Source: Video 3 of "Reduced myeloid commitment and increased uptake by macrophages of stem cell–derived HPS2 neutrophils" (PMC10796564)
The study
The authors grow neutrophils from human induced pluripotent stem cells (iPSCs) of a patient with Hermansky-Pudlak syndrome type 2 (AP3B1 mutations, with low blood neutrophil counts) and of a healthy donor, and compare how the cells develop and how they behave alongside macrophages.

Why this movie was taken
It is the healthy-donor (WT-30) co-culture; a matching movie uses patient cells. iPSC-derived progenitors at day 25 of culture, stained with CellTracker Red (shown magenta), were added 3:1 to macrophages grown from healthy-donor blood monocytes with M-CSF and stained with the dye DiO (green). Both dyes mark whole cells and do not report a specific protein. The view is a zoom on one macrophage. Confocal z-stacks (40x, 37°C) are shown as computed 3D surfaces with a manually set threshold, so surface texture and small fragments depend partly on that setting. Single panel in a 3D box; clock at bottom right, running from 0 to about 2 h 15 min. Scale bar 15 µm.

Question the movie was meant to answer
How do the magenta cells move and behave around the green macrophage over time, and what contact, if any, occurs between them?

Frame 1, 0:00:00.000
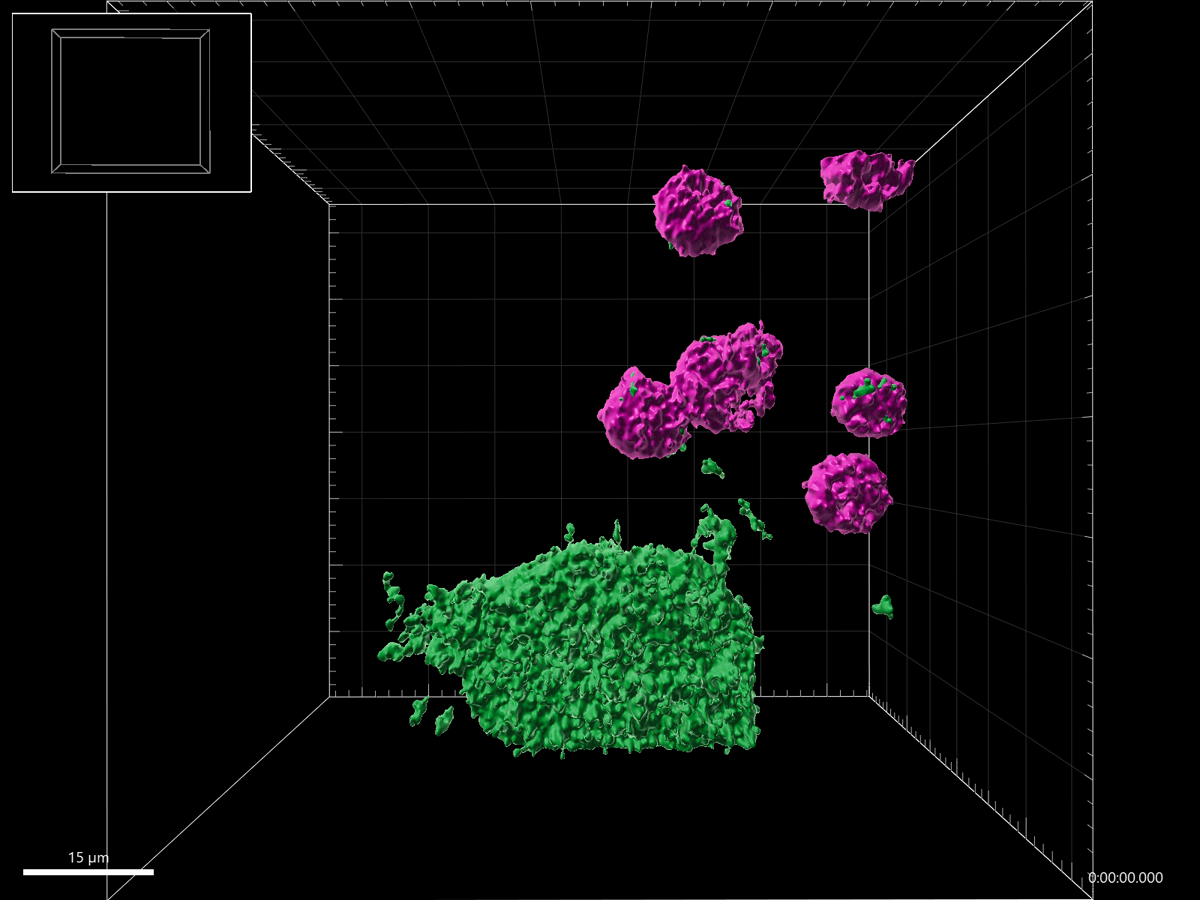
The system is a small reconstruction of how phagocytes and young granulocytes meet. One DiO-stained macrophage, grown from healthy-donor monocytes with M-CSF, shares the dish with healthy iPSC-derived, CellTracker-stained cells at a stage when the culture is making neutrophils. In marrow and other tissues, macrophages probe neighbours with actin-driven protrusions, support developing blood cells, and engulf those that display "eat-me" signals such as phosphatidylserine. Living neutrophil-lineage cells can instead crawl, touch and leave. This healthy pairing sets the baseline for the patient cells: do they approach, does contact last, and does it end in uptake?

At the start the macrophage is well spread, roughly 40 µm across, with a tapered end and short projections, including a thicker one on the side facing the progenitors. Detached DiO pieces nearby are probably thin processes broken up by the threshold, or shed membrane. About six or seven CellTracker cells, each near 10 µm, lie off its body. Most are rounded, suggesting little migration yet, while a few are clustered and one has an irregular outline. None clearly touches the macrophage body. Small DiO patches on several may be macrophage membrane from earlier contact, transferred dye or signal overlap, so they do not establish contact.

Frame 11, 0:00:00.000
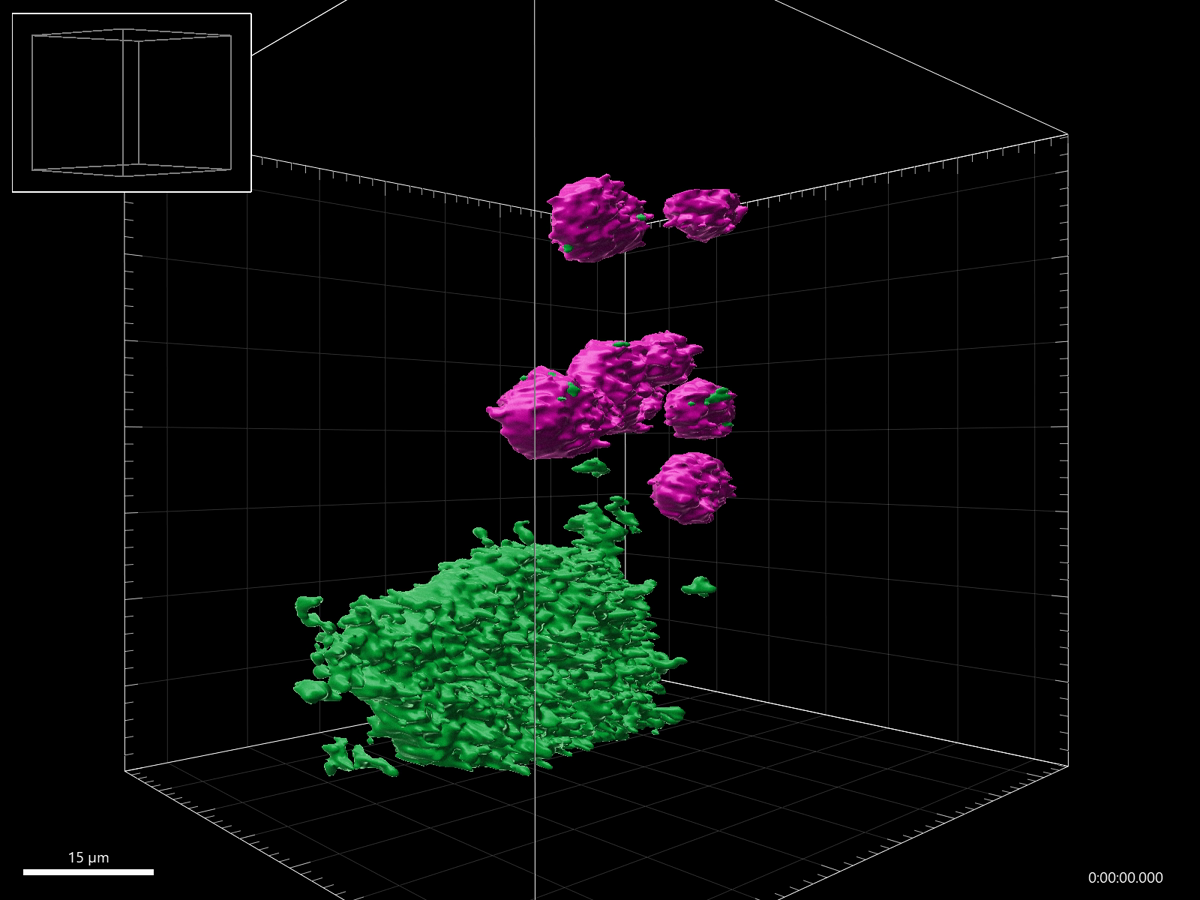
No biological time has passed: the clock still reads zero and only the viewpoint has turned, so none of the apparent shifts is migration or shape change. The new angle does test the starting arrangement. The macrophage body and the CellTracker cells stay separated when seen obliquely, which supports the earlier reading that no progenitor is resting on or being engulfed by the macrophage body.

The cluster shows two full-sized adjoining progenitors, and the larger carries a lobe roughly half a cell wide that could be its own extension or a small third cell, so the count stays at about six. Whether the cells adhere to one another or merely settled together cannot be told yet. The macrophage's thicker projection still points toward this group, with a separate DiO piece in the gap. A process too thin to pass the threshold could bridge that space, but a detached fragment would look the same. The DiO patches sit at the progenitors' surfaces, though their origin remains unclear. Cell thickness is hard to judge because confocal surfaces stretch along depth.

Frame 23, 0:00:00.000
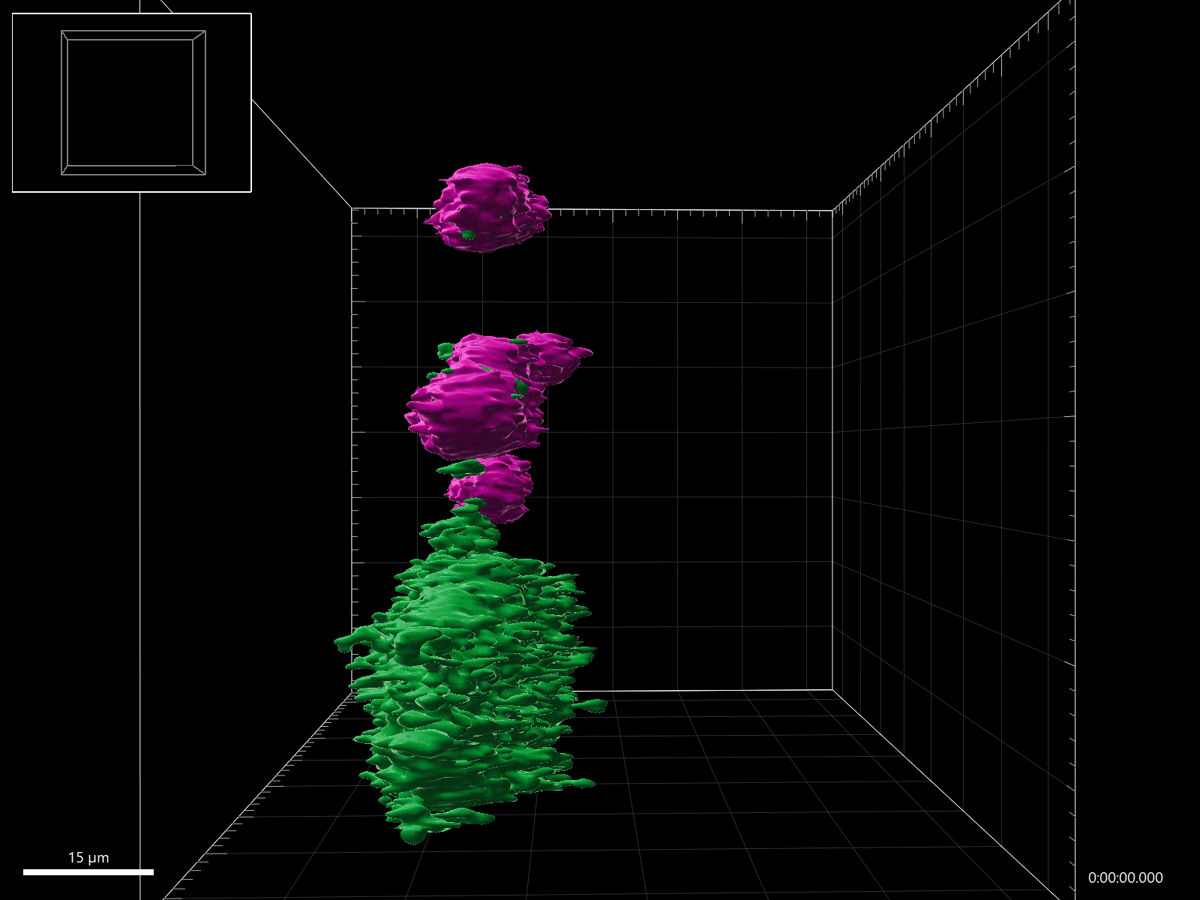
The co-culture is still at its starting moment: the clock has not left zero and only the viewpoint has swung round, so no cell has migrated, joined or made contact. The macrophage's thick projection now seems to meet the single progenitor below the cluster, but the oblique view showed a gap there, so this is overlap along the line of sight. The two outermost progenitors likewise only appear to merge.

Seen nearly edge-on, the macrophage and progenitors occupy a similar, overlapping depth range. The progenitors have therefore probably settled onto much the same level as the macrophage, where either cell type could reach the other by crawling or extending a process. The macrophage's apparent thickness and the drawn-out cell outlines are probably exaggerated by axial blur. The detached DiO piece remains between the projection and the cluster, so a bridge too thin for the threshold is still possible but unproven.

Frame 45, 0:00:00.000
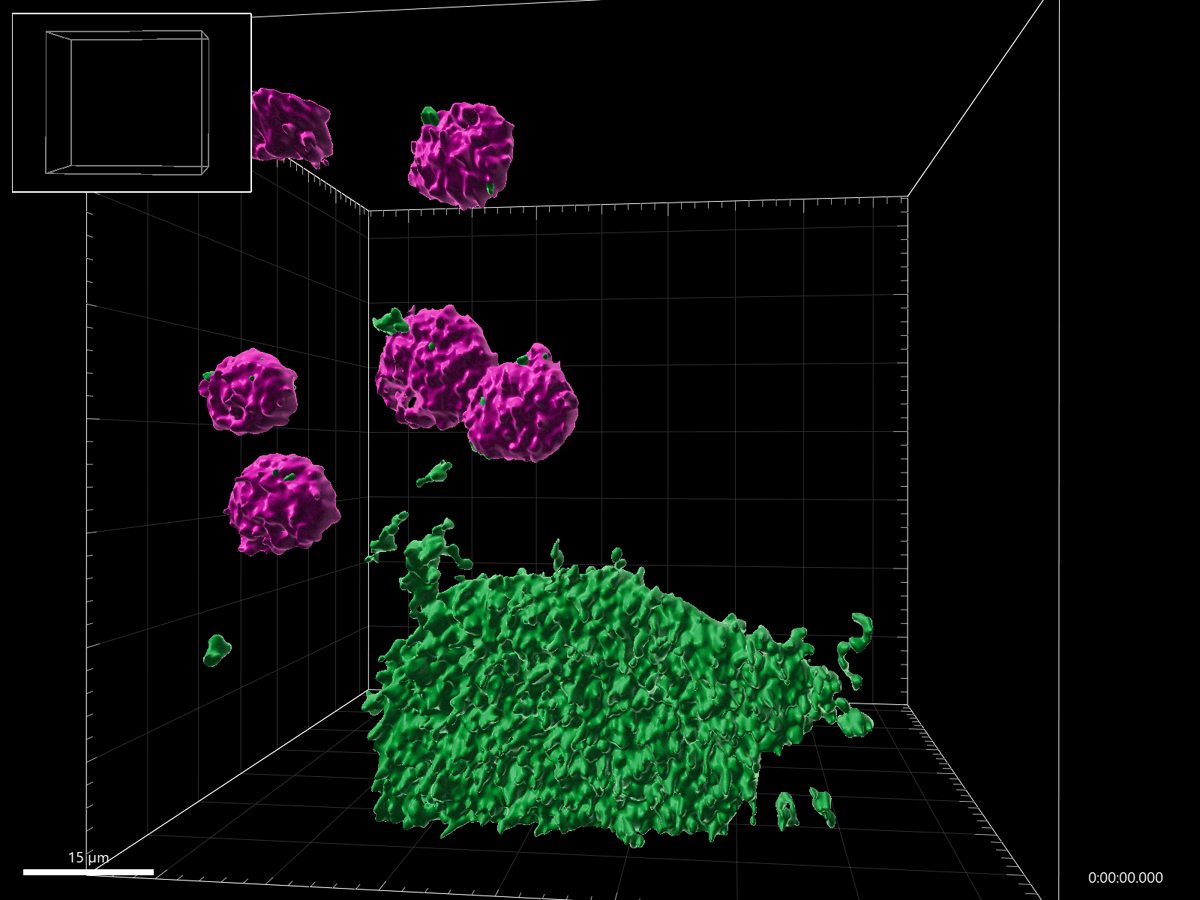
The co-culture has still not advanced: the clock reads zero and the cells have only been turned back toward face-on, so nothing here is migration, retraction or detachment. The view does settle one point. The macrophage's thick projection and the nearby single progenitor are clearly apart, confirming that their apparent meeting was overlap in depth. The starting state is therefore proximity without resolved contact with the macrophage body.

The projection itself divides into short, thin branches, consistent with actin-supported processes that could probe its surroundings, though a still moment cannot show whether they are active. The detached DiO piece lies free in the gap, so a sub-threshold bridge remains unproven.

From this side the cluster is plainly two adjoining progenitors, with the lobe of the larger one hidden behind it, so about six cells are in view. A small bump on one of them could be a protrusion or a cell fragment.

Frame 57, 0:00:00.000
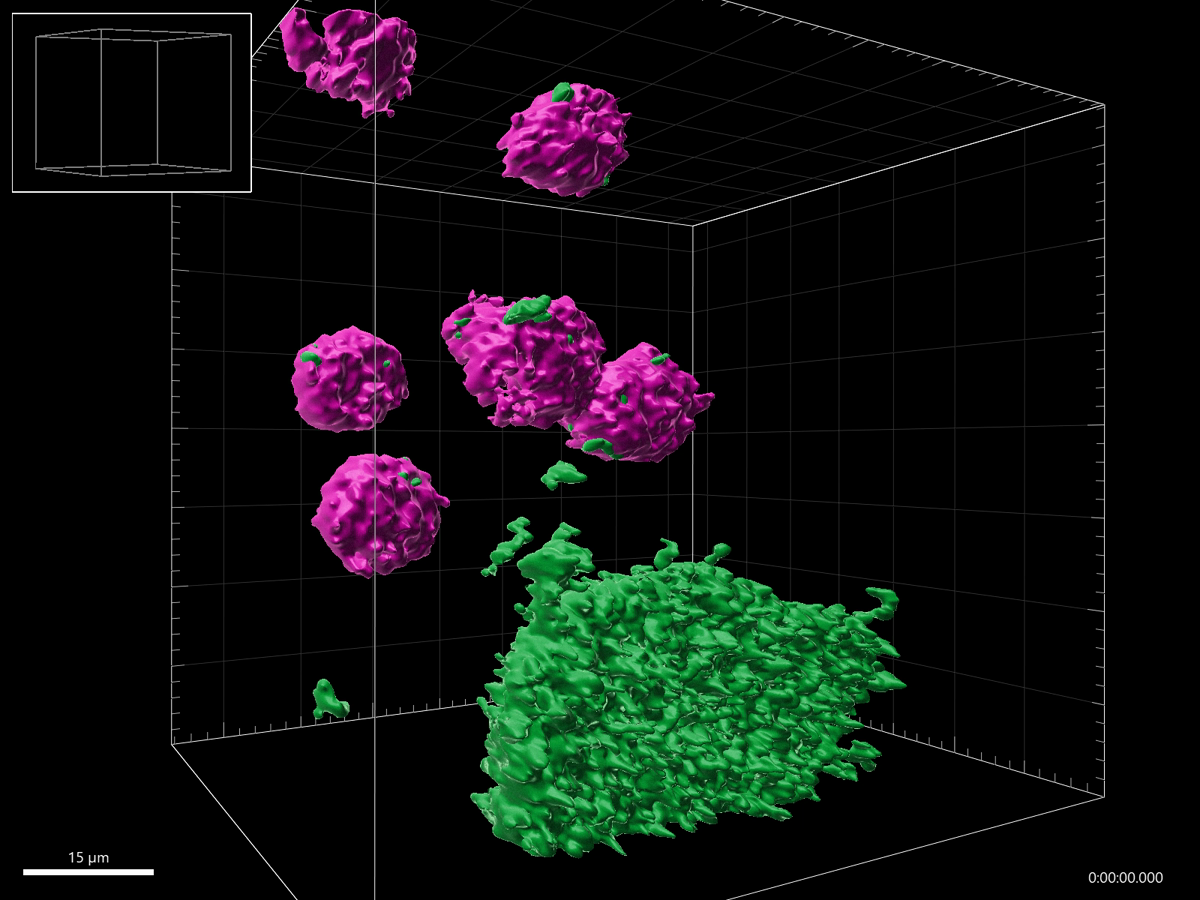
The co-culture is still at time zero and only the viewpoint has turned, so no cell has crawled, reached out or let go. From this side too, clear space separates the macrophage body and its thick projection from every progenitor, so the healthy pair starts close but without resolved contact.

The angle exposes a DiO patch on the underside of one paired progenitor, facing the macrophage, with the detached DiO piece just below it. A thin macrophage process reaching that cell, broken up by the threshold, would give this row. However, other progenitors carry patches on sides facing away, so earlier membrane transfer or dye carry-over fits as well.

The lobe of the larger paired progenitor shows again behind it, now with its own DiO specks: a small third cell or that cell's own extension. The most distant progenitor looks deeply notched, but it lies at the edge of the imaged volume, so it is probably cut off there and its shape says little about polarisation.

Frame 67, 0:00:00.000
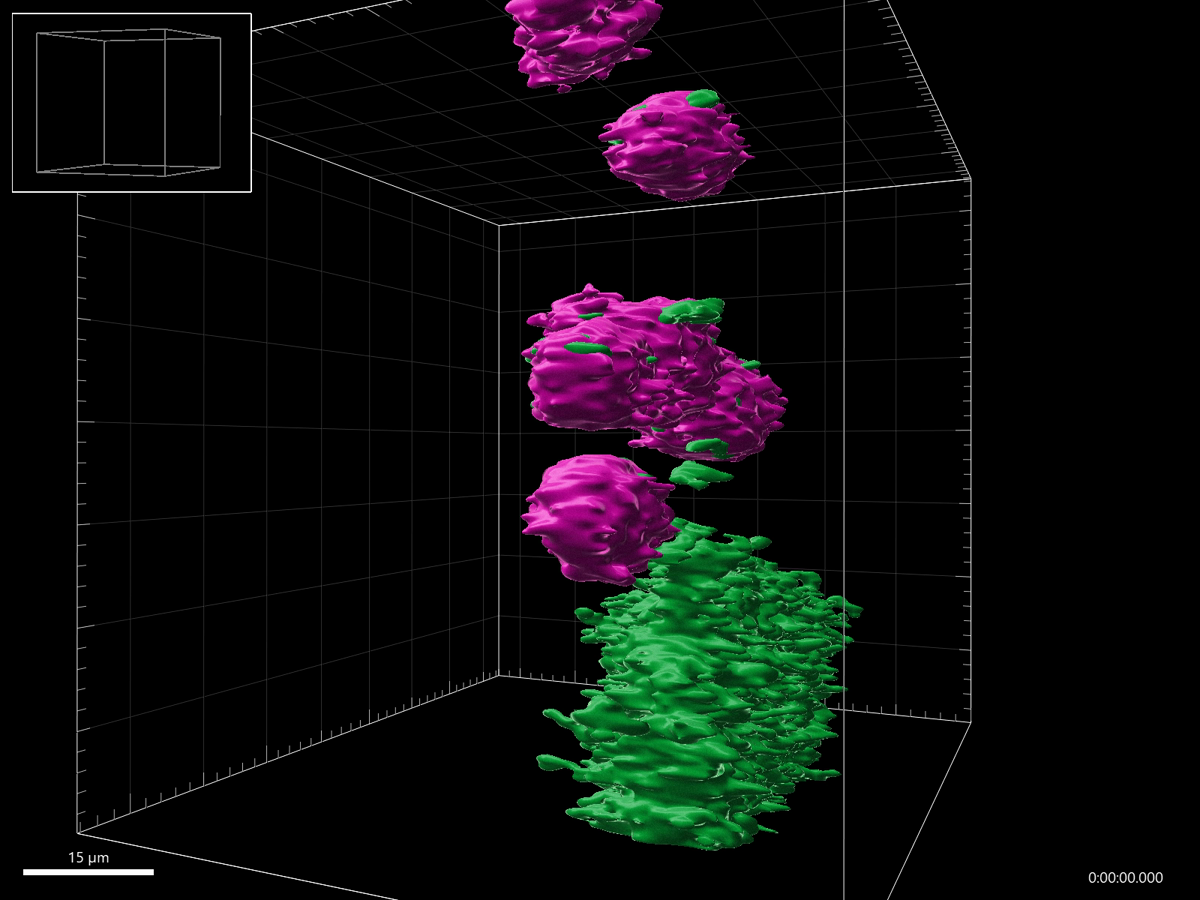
The co-culture remains at time zero and only the viewpoint has turned toward edge-on, so no progenitor has joined the cluster or touched the macrophage. The lone progenitor now overlaps the macrophage's thick projection, and another covers the cluster, but both were clearly separate a moment earlier in the turn, so these are line-of-sight overlaps.

The turn does add evidence about a possible bridge. The projection, the detached DiO piece and the DiO patch beneath the paired progenitor stay in a row as the angle changes, so they lie close together in depth as well. That modestly strengthens the idea of a thin macrophage process reaching toward this cell, broken up by the threshold. The gaps persist, however, and a shed membrane fragment or earlier dye transfer would still fit. Only movement over time could show whether the three parts behave as one process.

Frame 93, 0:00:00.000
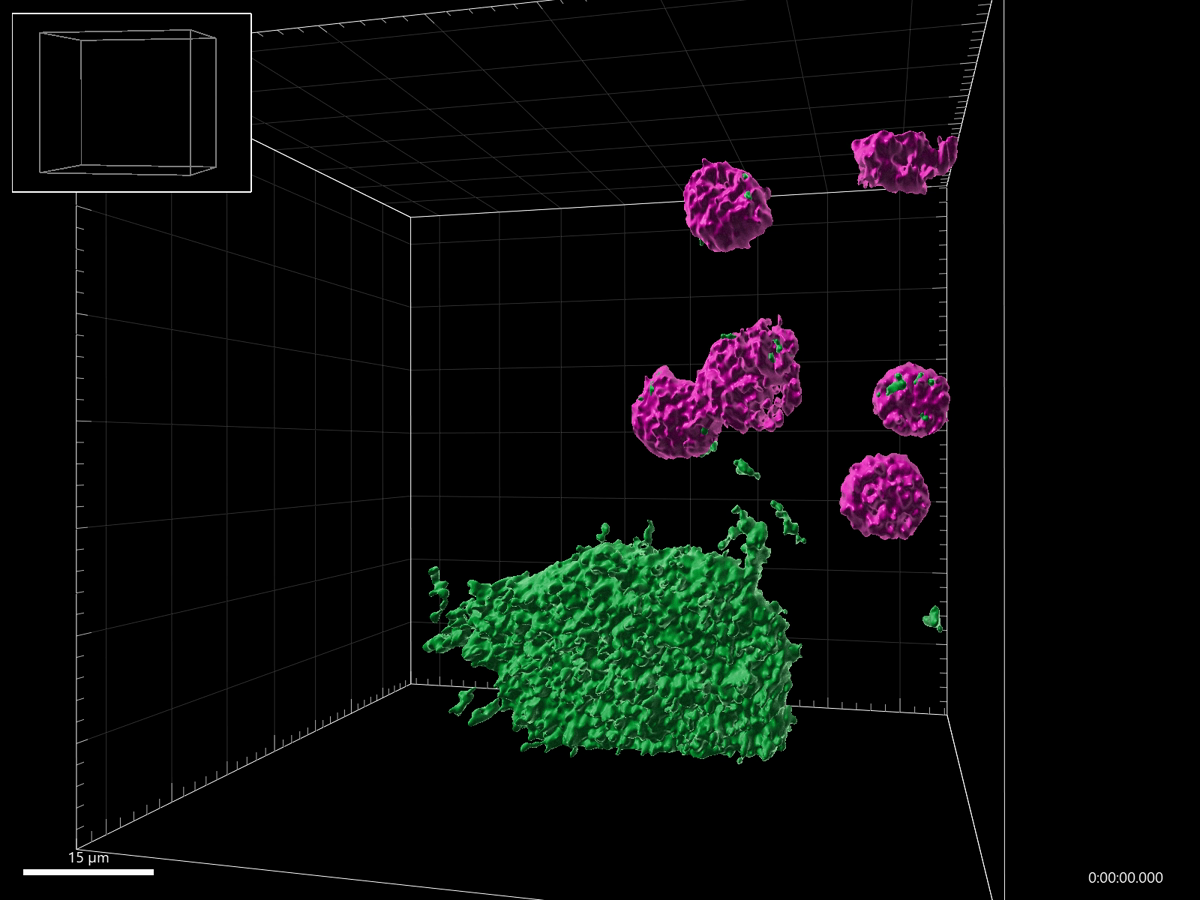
The co-culture is still at time zero. Only the viewpoint has swung through edge-on to a broad face, so no cell has moved, let go or changed shape. The lone progenitor that overlapped the macrophage's thick projection is again separate, by several micrometres.

The turn resolves the cluster into two adjoining progenitors. The lobe I left open as a possible third cell appears to belong to the larger of the pair, and the cell in front stands apart, giving about six progenitors.

The projection, DiO fragment and patch beneath the smaller paired cell remain roughly aligned but unjoined, so a thin macrophage process is still only a possibility. A second thin DiO strand lies beside the projection, toward the lone progenitor. That nearby cell shows no obvious DiO patch, whereas more distant ones do. Patches therefore do not track present closeness to this macrophage, which favours earlier transfer, dye carry-over or signal overlap for at least some of them.

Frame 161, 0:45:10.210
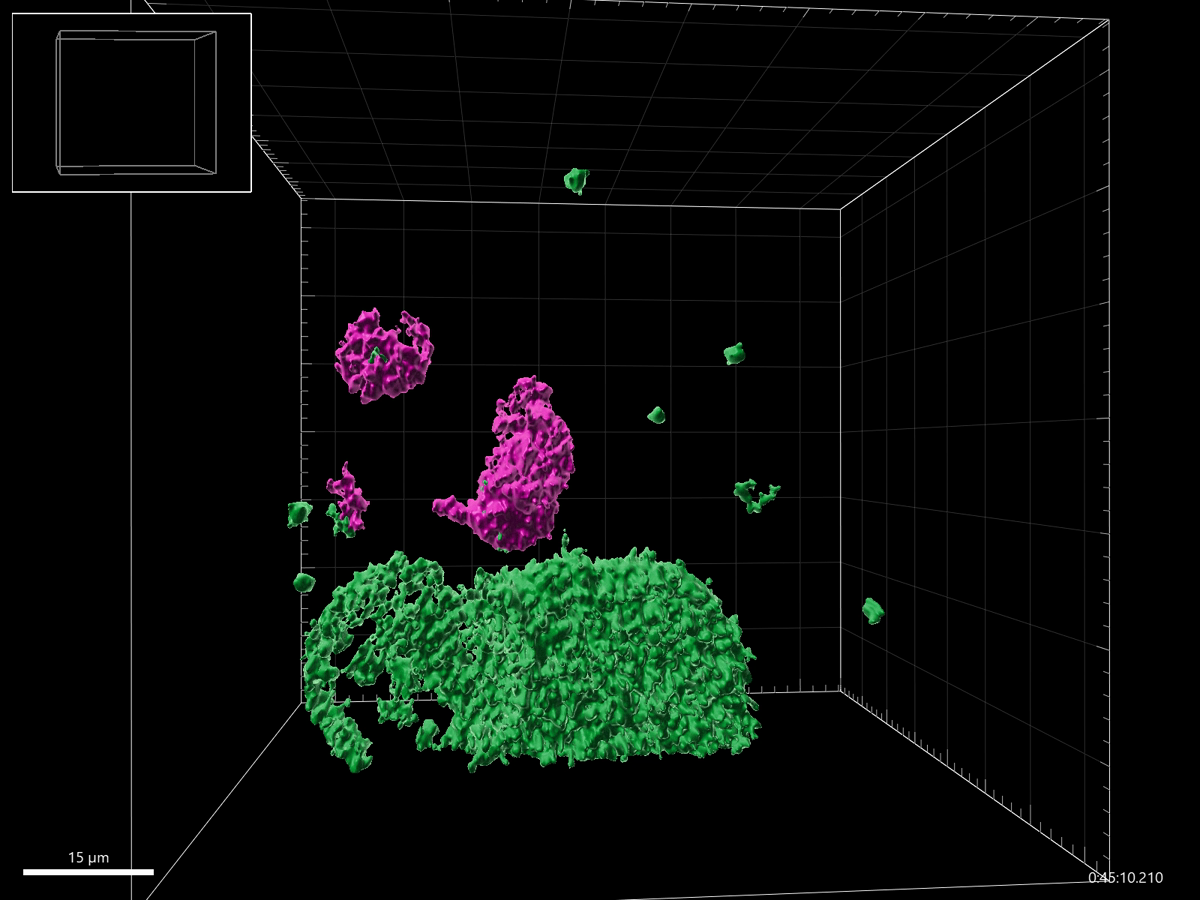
Once the clock runs, the healthy progenitors prove motile, and their traffic past the macrophage is fast. Four of the six starting cells leave the zoomed volume within about 20 minutes while others cross it, so the lower count implies turnover, not uptake. The adjoining pair instead stays. It comes down to the macrophage by about 0:15, and until about 0:27 one or both partners lie within a micrometre of its border or overlap it, with further close approaches at 0:32-0:39. Repeated touch is likely, though overlap in depth could mimic it; no cup forms. A single body at 0:35-0:38 is probably one partner hidden by the other. By 0:45 the partners are stacked end to end, about 20 µm long, the lower one 1-2 µm from the border beside a short DiO spike.

The macrophage meanwhile spreads. From about 0:09 to 0:18 its outline enlarges by roughly a quarter: the tapered end fills out into a rounded, perforated lobe, and the corner with the thick projection swells into a second one that meets the nearer partner at about 0:15. That corner flattens again by about 0:30, leaving DiO fragments nearby, while the first lobe persists. Reversible outgrowth suits actin-driven ruffling or spreading. Because both lobes grow from the body, a second macrophage is less likely; the holes could be thin, weakly stained or vacuolated regions. The aligned row did not persist as one process, weakening my bridge idea.

